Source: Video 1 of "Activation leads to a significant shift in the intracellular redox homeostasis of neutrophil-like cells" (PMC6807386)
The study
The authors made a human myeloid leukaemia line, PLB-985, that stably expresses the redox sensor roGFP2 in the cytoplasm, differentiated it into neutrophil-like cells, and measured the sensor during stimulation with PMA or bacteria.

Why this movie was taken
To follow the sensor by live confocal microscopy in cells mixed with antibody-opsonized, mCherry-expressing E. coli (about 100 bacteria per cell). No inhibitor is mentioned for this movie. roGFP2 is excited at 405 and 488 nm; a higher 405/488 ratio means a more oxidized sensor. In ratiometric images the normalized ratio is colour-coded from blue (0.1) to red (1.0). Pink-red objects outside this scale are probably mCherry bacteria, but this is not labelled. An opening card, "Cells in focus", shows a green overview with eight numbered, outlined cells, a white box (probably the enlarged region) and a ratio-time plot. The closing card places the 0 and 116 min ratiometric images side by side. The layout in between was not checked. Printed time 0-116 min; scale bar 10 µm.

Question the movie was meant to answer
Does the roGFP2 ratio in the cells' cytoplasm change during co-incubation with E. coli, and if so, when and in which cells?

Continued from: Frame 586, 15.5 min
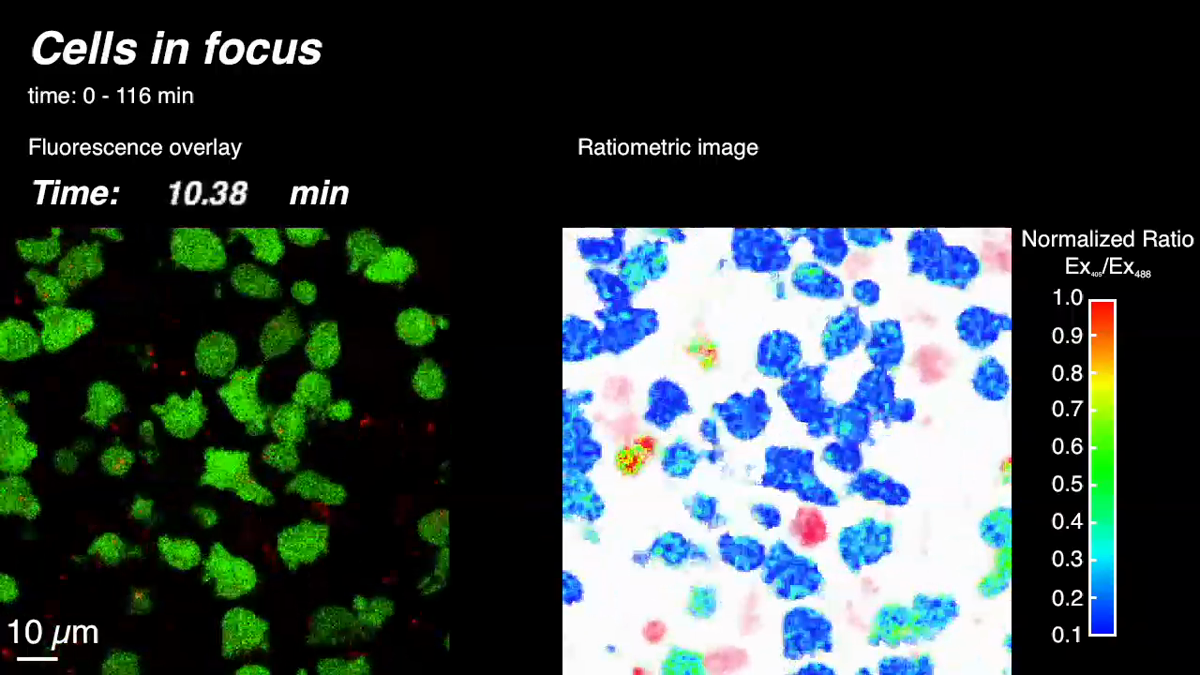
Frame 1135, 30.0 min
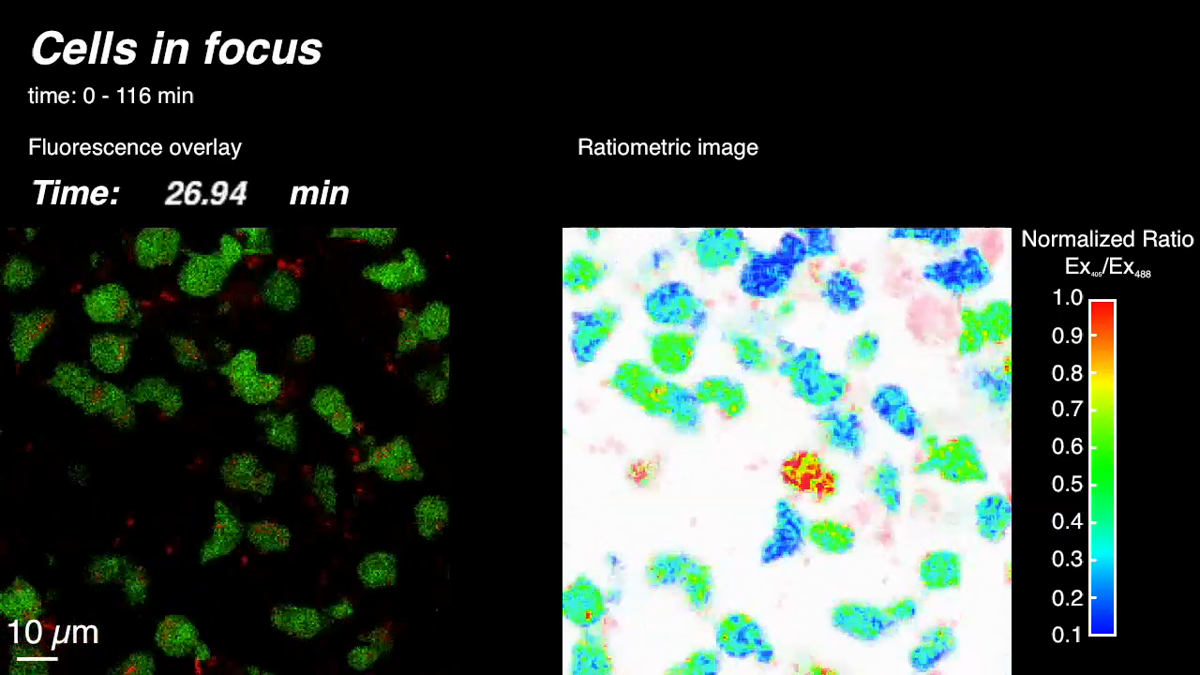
Cytoplasmic oxidation is now spreading from isolated cells to much of the population. The typical cell reads about 0.2 at 13 min, 0.25 near 16 min, 0.3 by 20 min and 0.35 by 27 min, with the most oxidized tenth near 0.6. This gradual, delayed rise fits growing bacterial uptake and NOX2 activity, with oxidants or oxidized glutathione outpacing NADPH-dependent reduction, although NOX2 is not tested here.

One central cell shows the onset directly. It reads about 0.5 at 22 min, meets a bacterial clump at its edge near 23.5 min, and climbs to 0.7 by 24.5 min and 0.85 by 26.7 min while its sensor is still clearly bright. So a single cell can oxidize within minutes while the population average creeps; it had already begun rising before this clump, perhaps from earlier uptake. In contrast, a large lobed cell near the upper edge remains at 0.15-0.18 throughout, with bacteria nearby. More cells now overlap bacterial signal, making staggered uptake plausible, but internalization is unproven and few onsets can be tracked. Sensor fluorescence dims overall, as oxidation would lower 488-nm excitation, but it also dims in cells that stay reduced, so bleaching contributes.

The small mixed-ratio cell stays high but nearly loses its sensor signal, so it may be dying or leaving focus.

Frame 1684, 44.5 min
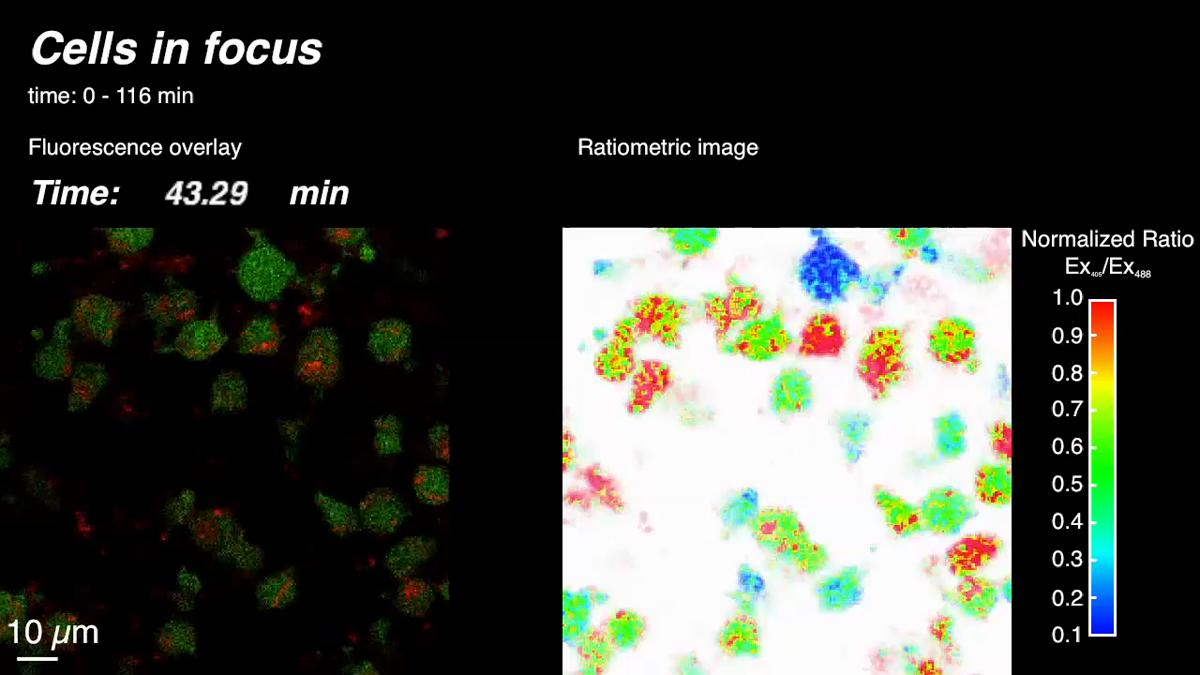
Cytoplasmic oxidation now dominates the population: between about 27 and 43 min on the printed clock, typical cells go from 0.3-0.5 to 0.5-0.7, and many reach 0.8-1.0. Oxidant production is probably outrunning NADPH-dependent glutathione recycling in cell after cell, with onsets staggered. The mixed values within dim cells are probably pixel noise rather than redox compartments.

The highest ratios now often coincide with bacterial load. Several cells in the upper group have probable bacteria over their bodies and read 0.8-1.0. By contrast, a large, bright cell near the upper edge has little or no bacterial signal over it and stays at 0.1-0.2, even while touching a partly oxidized neighbour at about 41 min. It argues that shared illumination, bleaching or oxidants leaking from neighbours cannot alone explain the rise, and favours a cell-intrinsic trigger such as phagocytosis. Uptake remains unproven in this single plane, and that cell may simply lack NOX2 activity or be poorly differentiated.

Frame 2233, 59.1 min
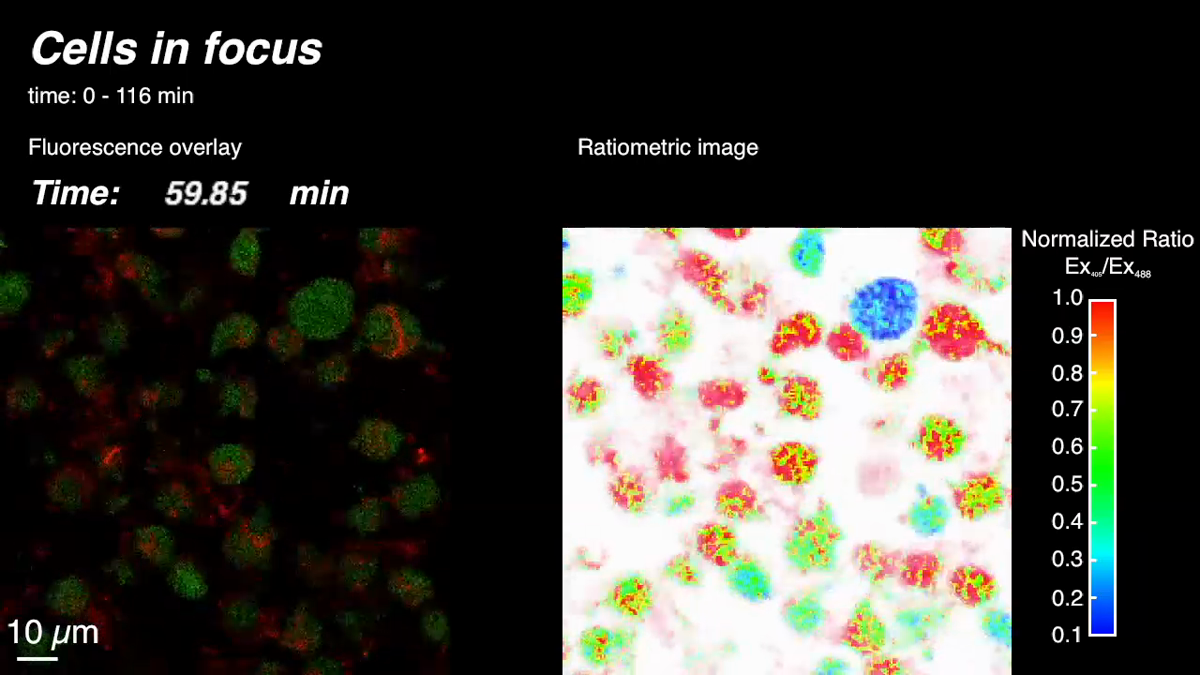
Oxidation is deepening across the population: by 60 min on the printed clock, many cells read 0.7-1.0, while a smaller group remains near 0.3-0.5. NOX2 output has probably exceeded NADPH-dependent glutathione recycling in most cells. Rapid movement through the focal plane means much of this shift is seen in newly arriving cells, not followed cell by cell.

The large cell near the upper edge is the clearest exception. It loses its small protrusion, rounds up and shows a wider profile, yet stays near 0.1-0.2, with at most a slight rise. It touches or lies close to oxidized neighbours, including one at about 0.9-1.0 that carries a prominent streak of probable bacteria, while almost no bacterial signal overlies the large cell itself. This strengthens the case for a cell-intrinsic trigger. Its size and apparent lack of uptake suggest a poorly differentiated PLB-985 cell, which could have few phagocytic receptors or little NOX2; the movie cannot distinguish these from simply not being activated.

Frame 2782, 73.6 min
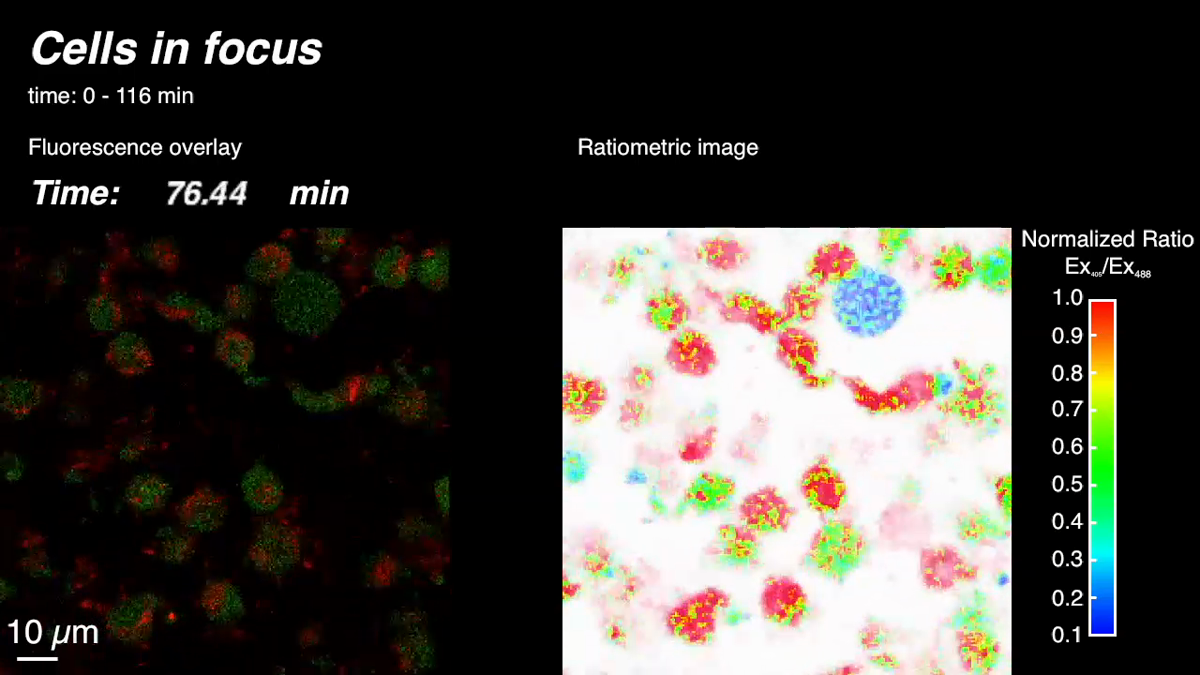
Cytoplasmic oxidation is levelling off. From 60 to 76 min on the printed clock, roughly three quarters of cells stay above 0.7, and an intermediate group near 0.4-0.7 persists with no clear further shift. Oxidant production may now balance NADPH-dependent recycling, but near-complete sensor oxidation would also hide continuing NOX2 output.

High oxidation has not stopped movement. Below the large cell, a bacteria-loaded cell is compact until about 73 min, elongates by 74 min, and from about 75 min appears as a thin, bent arc of at least 20 µm reaching toward neighbouring cells, still at the top of the scale. If it is a single cell, its actin machinery and energy supply still work, so the oxidized state is not simply death; being pulled between moving neighbours is the alternative.

The large cell remains near 0.2, at most slightly higher, despite contact with bacteria-loaded, oxidized neighbours. Its sensor signal nonetheless fades, so bleaching or focus contributes to dimming without producing a high ratio. Bacterial load does not set the ratio alone: a broad cell with bacterial specks in the lower centre reads about 0.6-0.7, below many of its neighbours.

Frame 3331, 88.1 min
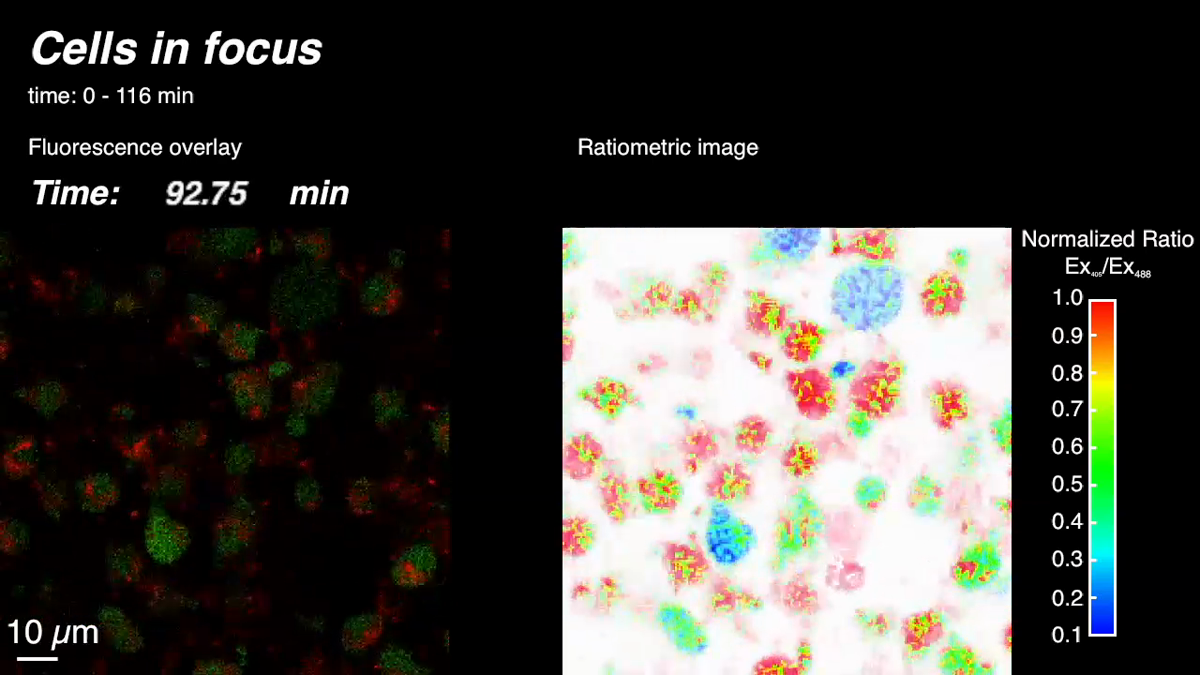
Cytoplasmic oxidation holds at its plateau: from 76 to 93 min on the printed clock, most cells read 0.6-1.0, with no clear return to reduction. Ongoing NOX2 output balanced by NADPH-dependent recycling would give this, as would a nearly saturated sensor.

The large cell is no longer the only exception. A bright, pear-shaped cell with almost no bacterial signal, at about 0.2, is in the lower centre by 93 min, and another reduced cell lies at the upper edge. A similar bright cell at 79 min reads 0.2-0.3, but its identity with the later one cannot be established. These are probably unactivated cells entering focus rather than cells that recovered. Their ordinary size makes poor differentiation a less general explanation than missed uptake.

Below the large cell, a heavily loaded cell stays near 0.8-1.0 while a tiny sensor-bearing body beside it, perhaps a cell fragment, remains near 0.1-0.2 from 87 to 93 min. Such sharp differences between neighbours again favour oxidation confined to individual cells over a shared extracellular oxidant.

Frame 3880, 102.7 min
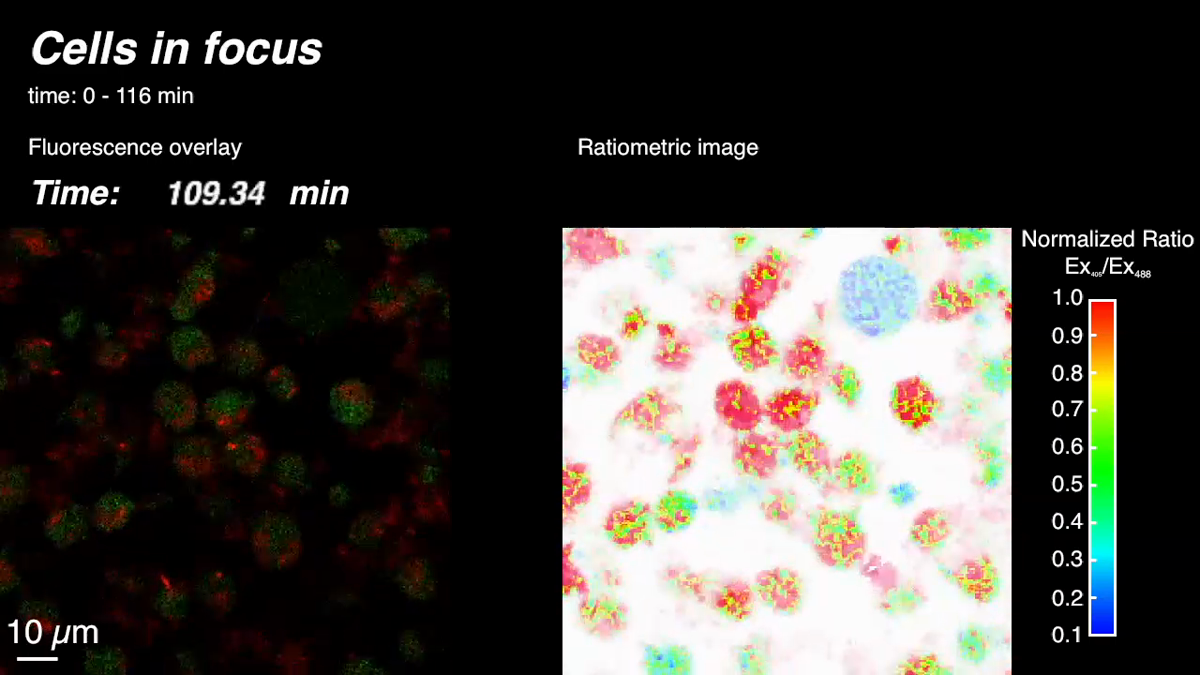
Cytoplasmic oxidation persists without visible recovery: from 93 to 109 min on the printed clock, most cells still read 0.6-1.0. By the end, a central cluster of compact, bacteria-associated cells is mostly at 0.8-1.0. Sustained NOX2 output is probably still offsetting NADPH-dependent recycling, although exhausted reducing capacity would look the same.

A reduced minority also persists. The pear-shaped cell is lost from its place by about 96 min, so its fate is unknown. A bright cell at 0.2-0.3 appears at 107 min beside a bacteria-loaded neighbour, with little bacterial signal of its own, then cannot be followed with confidence. Near the lower edge, an elongated cell, probably the same one in successive views, stays around 0.2-0.4. These cells fit missed uptake or a weak NOX2 response better than a synchronized recovery.

The large cell remains near 0.1-0.25 as its sensor fades further, again showing that dimming alone does not create a high ratio.

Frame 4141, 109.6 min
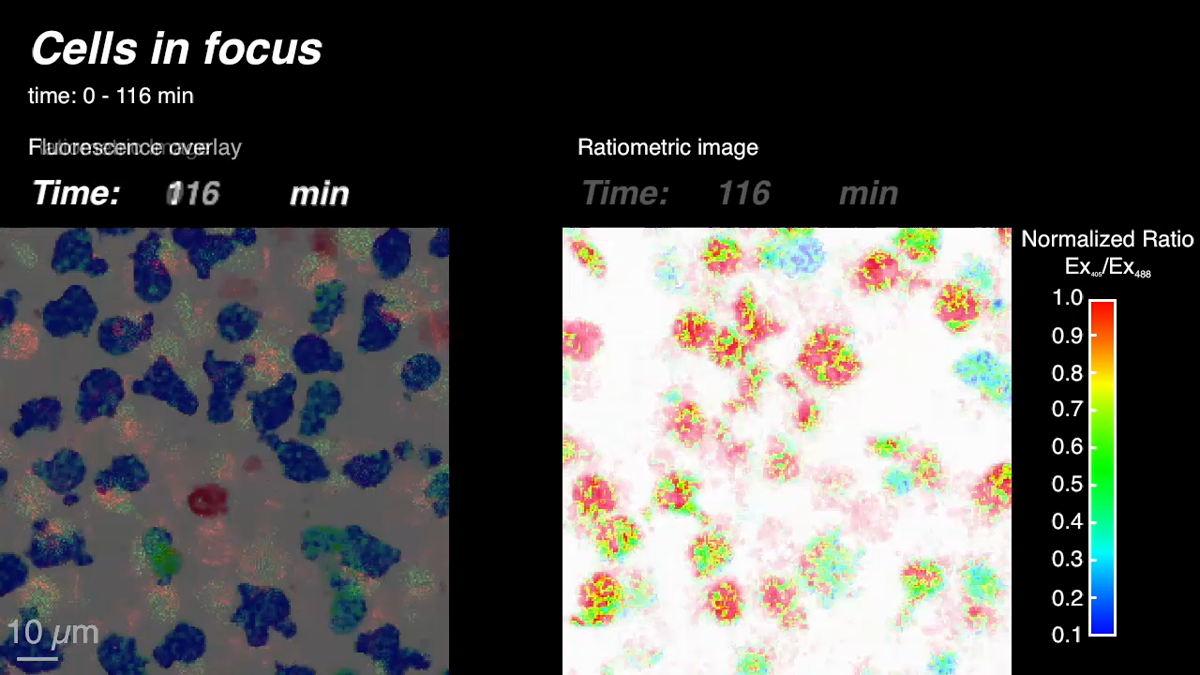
The cytoplasm remains oxidized to the end of the recording: from 109 to about 116 min on the printed clock, most cells stay at 0.6-1.0, with no population-wide recovery. Several have dense, probable bacterial signal set within a rim of sensor-bearing cytoplasm, which supports internalized bacteria in phagosomes and sustained NOX2 output, although a single plane cannot prove uptake.

The large reduced cell vanishes. By 109 min it is a pale disc about 19 µm across; near 110 min it fades in place and is gone within about half a minute, while the cells beside it stay sharp. Sudden loss of its remaining cytoplasm by membrane rupture would look like this, but so would a jump out of the plane: an equally dim, low-ratio cell appears at the upper edge in the next view and may be it.

A broad, bacteria-associated cell in the lower centre hardly moves while its ratio drops from about 0.85 to 0.6. NADPH-dependent recycling may be regaining ground there, but its sensor signal weakens at the same time, so a focus change is at least as likely.

Reduced cells still pass through, including one near 0.2 seen briefly at 114.6 min.

The uniformly reduced cells now fading in are the 0 min map, not a late recovery; the comparison shows how far most cytoplasm has shifted.

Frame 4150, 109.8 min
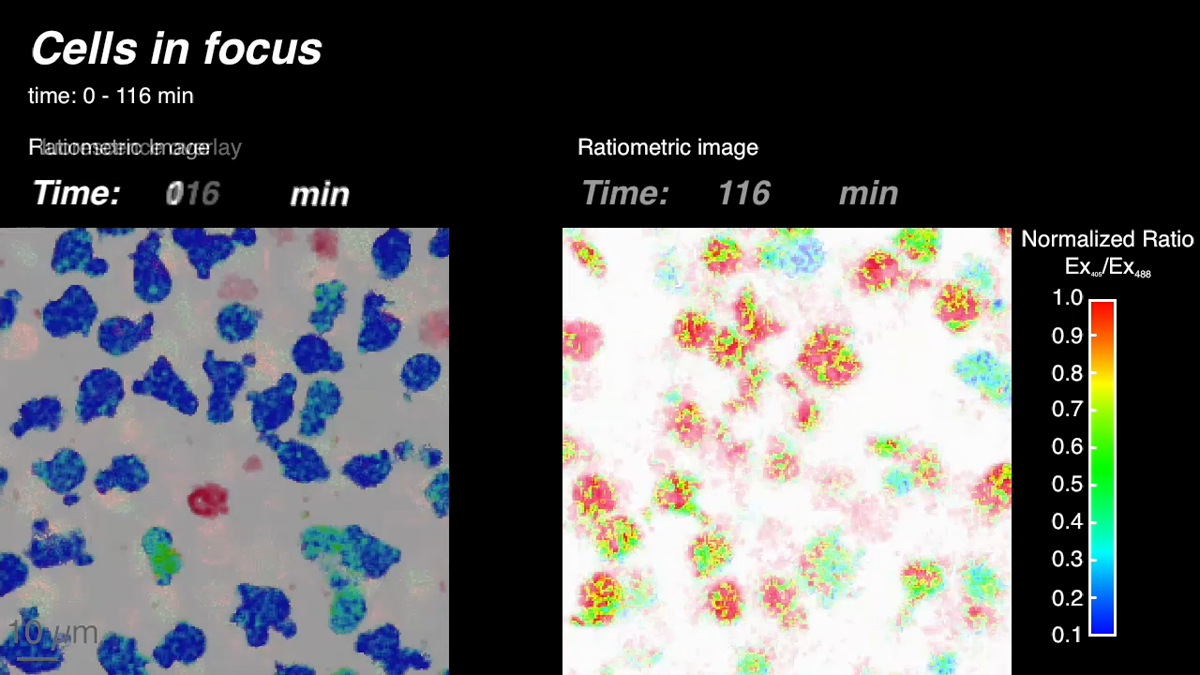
The cells did nothing new here, because the recording has ended and the starting map is being set beside the 116 min map. The comparison still answers the main question: co-incubation with E. coli moved most cytoplasm from about 0.1-0.2 to about 0.6-1.0. Oxidant production, probably from NOX2, has therefore outpaced NADPH-dependent glutathione recycling in most cells, though no inhibitor tests this here.

The cells also differ in form. Many at the start are lobed or drawn out, as crawling cells are, while most in focus at the end are compact and carry probable bacteria, which would fit rounding after uptake. Migration prevents matching individuals between maps.

A few cells at the upper and right edges still read about 0.2-0.3 at 116 min, so the response is not universal.

One caution concerns the endpoint: the sensor is now several-fold dimmer than at the start, so noise scatters pixels above and below each cell's true ratio, some beyond the top of the scale. Bacterial fluorescence is not the likely cause, because bacteria over still-reduced cells left their ratio low. The exact top values are uncertain, but the shift is not.

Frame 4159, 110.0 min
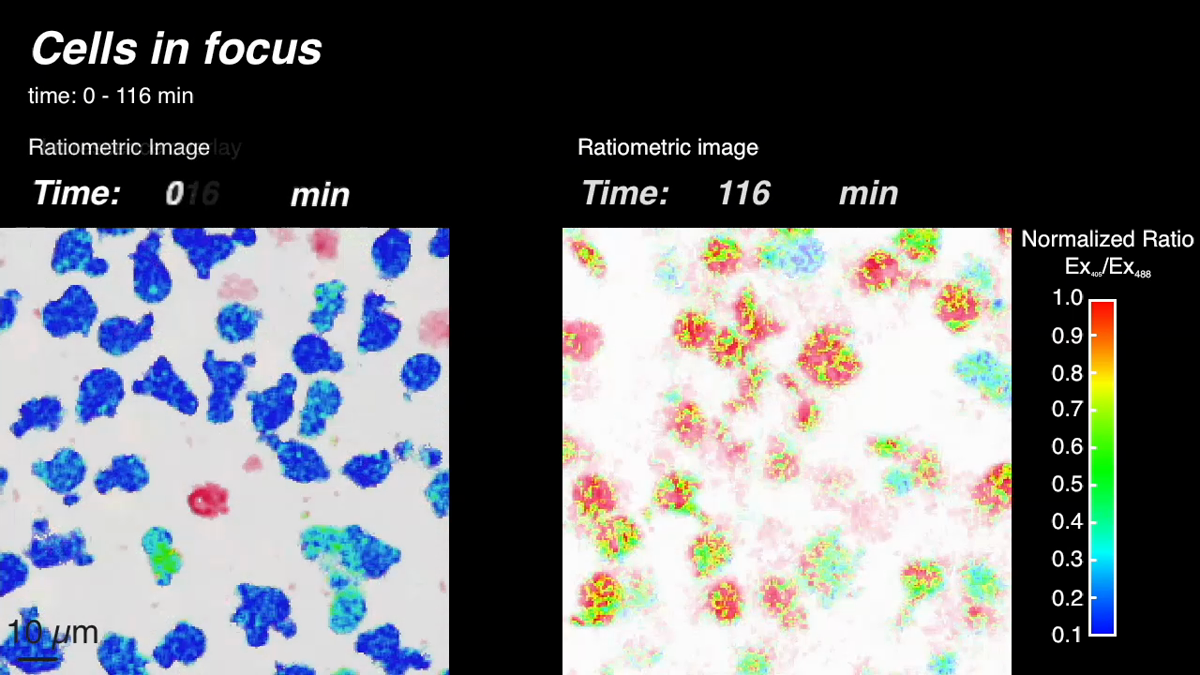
The cells did nothing new here: the recording is over, and the 0 min map has only finished fading in beside the unchanged 116 min map. Seen cleanly, the starting cytoplasm is evenly reduced, about 0.1-0.2 in nearly every cell. This fits intact NADPH-driven glutathione recycling, with a few cells near 0.3-0.5.

The clean pair also sharpens the endpoint. Many cells at 116 min contain off-scale pixels, like those of the ring-like body at 0 min. In that body they come without sensor signal, as in a dead or autofluorescent cell; in the late cells they are mixed with in-scale pixels and a dim but real sensor signal, as expected if a highly oxidized, noisy ratio spills past 1.0. Counting only the in-scale pixels, the typical late cell still reads about 0.8. Oxidation of most cytoplasm, with a reduced minority, stands.

